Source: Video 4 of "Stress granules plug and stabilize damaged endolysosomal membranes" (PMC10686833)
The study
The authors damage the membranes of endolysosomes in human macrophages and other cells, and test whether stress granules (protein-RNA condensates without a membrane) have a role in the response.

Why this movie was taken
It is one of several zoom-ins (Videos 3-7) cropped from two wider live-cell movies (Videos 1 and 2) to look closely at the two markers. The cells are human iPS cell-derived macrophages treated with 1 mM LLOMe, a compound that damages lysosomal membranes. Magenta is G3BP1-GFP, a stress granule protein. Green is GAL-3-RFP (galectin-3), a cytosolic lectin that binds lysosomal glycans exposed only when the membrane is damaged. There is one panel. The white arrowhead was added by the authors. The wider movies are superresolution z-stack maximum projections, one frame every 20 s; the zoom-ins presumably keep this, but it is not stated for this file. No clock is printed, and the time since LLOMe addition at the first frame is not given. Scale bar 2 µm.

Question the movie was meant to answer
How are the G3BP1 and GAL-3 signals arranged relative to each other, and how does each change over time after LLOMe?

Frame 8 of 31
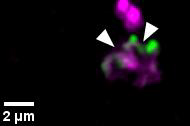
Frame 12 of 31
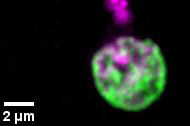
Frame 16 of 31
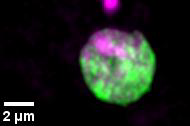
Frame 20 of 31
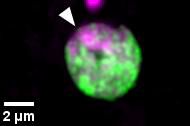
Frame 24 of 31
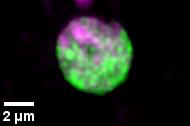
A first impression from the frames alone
The rim that GAL-3 reaches first ends up among the GAL-3-poorest parts of the organelle. Seen: in frames 7-9 the two brightest GAL-3 sites are compact spots at this pole. In frames 10-12 they merge into a still GAL-3-positive shoulder. From frame 13 the rim between the arrowheads is weak, and by frames 20-31 the far shoulder is also dominated by G3BP1 with little GAL-3, while the opposite half stays bright. Background: galectin bound multivalently to glycans is expected to persist, so the earliest-loaded site should not become the poorest. Inference: GAL-3-coated membrane may be lost from the breach (retracted, shed or patched), condensate may displace or mask the lectin, or the early spots may have been local pools that redistributed. The notes describe the spots losing prominence and the later weak rim, but do not connect them as a reversal at one place. The probable focal shift at frames 12-13 could explain part of it.

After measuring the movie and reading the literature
Damage marker fades where it first arrived
On one large damaged lysosome, the protein that marks broken membrane appears first and brightest at one end but is later weakest there; 6 of 20 other lysosomes in two movies show the same change in order, so it is not a rule.

First, what is missing. The cause cannot be tested here: that needs raw z-stacks, a membrane marker such as LAMP1, and matched organelles without condensate. The one comparison I could make, reversal in G3BP1-rich against G3BP1-poor organelles, does not favour the condensate: 3 of 9 against 3 of 11 (my split of).

Galectin-3 binds sugars exposed when a lysosome breaks, so the place that opens first should stay labelled. On the large organelle in Video 4 it does not. I measured it in the parent movie, Video 2, without arrowheads and with little early clipping. Two compact GAL-3 spots in frame 7 become two humps beside a notch that can be followed. From frame 9 to 31 rim GAL-3 falls from 133 to 84 at the left shoulder and 143 to 64 at the right, while the opposite rim rises from 55 to 107. The right shoulder goes from the brightest of 36 angles to the dimmest. With a mask made from both channels, the reversal survives at four rim depths, but the absolute fall depends on depth: 32-58% right, 14-52% left. The left shoulder may therefore be mostly spreading inward. Organelle mean GAL-3 is steady from frame 13, and G3BP1 at the shoulders rises, so bleaching is unlikely. A jump in image quality at frames 12-13 is real, but the decline begins before it and continues after it.

It is not a rule. In 20 other organelles of Videos 1 and 2, the first-loaded sector ended lowest in 6 (2.5 expected by chance) and stayed in the upper half in 9. One of the six is almost free of G3BP1. The second large organelle reverses only because its far half overtakes, and the Video 6 organelle keeps its first pattern. After frame 13, GAL-3 and G3BP1 changes do not match by angle (rho 0.05).

My reading is early pools that spread and are overtaken, plus some local loss at the right shoulder. That the plug removes GAL-3 is possible but weak.

The source paper, PMC10686833, shows G3BP1 and GAL-3 segregated, and both rising with time. I found no site-by-site GAL-3 history in the passages or figures I opened, and four searches found none. What remains new is this history on one organelle: GAL-3-poor rim is not always undamaged rim.

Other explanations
1. Spreading and overtaking alone, about 30%: spots are round, about 0.65 um, and broaden into domes (peak 241 to 191 while signal within 8 px grows 12837 to 23930). Left shoulder loses only 14% in the deepest band, as spreading predicts. Against: right shoulder keeps falling after frame 13, 122 to 64, at all depths.
2. Focus, tilt or z-range, about 20%: at frames 12-13 frame difference jumps 0.58 to 0.99, background G3BP1 falls 9.4 to 3.9 and organelle G3BP1 92 to 73. Against: decline begins before and continues after, and G3BP1 at that rim rises over the series. Raw stacks are needed.
3. Condensate or repair beneath it removes, masks or excludes bound GAL-3, about 15% (a specific cause, overlapping the best explanation's 45%).
4. Bleaching, clipping or display, under 5%: stable mean; clipping would understate the early peak.

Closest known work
Nearest opened: PMC10686833 (source). Same cells, same end-state segregation; new here is only the history, that the first-loaded rim of one organelle becomes GAL-3-poor.
PMC11649789 (passages opened): GAL-3 restrains stress granules through PKR-PACT; signalling, not spatial.
PMC7416114 (search opening only): order of damage signals on bacterial vacuoles.
PMC13358411 (search opening only): Gal3 removal from damaged lysosomes depends on RNF115; whole-lysosome clearance, not one rim site.
Four searches of titles and abstracts only.

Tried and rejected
- As a general rule: rejected, 6 of 20 (small organelles have few pixels and early registration is uncertain).
- Second large organelle as absolute loss: no; its pole rises or holds (N 77 at frame 31, 104 at 34, 113 at 51) while the far half overtakes; its early centre was extrapolated.
- Late whole-organelle GAL-3 loss in G3BP1-rich organelles (141 to 71, 118 to 57, 97 to 52 and others): counterexamples rise (about 93 to 140; 57 to 89), and G3BP1-negative ones go both ways (70 to 86, 64 to 44, 38 to 68), with a field-wide dip at frame 33.
- Video 8 (68 to 29 GAL-3, G3BP1 57 to 91): one z-section, may be movement.
- G3BP1-negative ring as control: segmentation merged and jumped, not used.

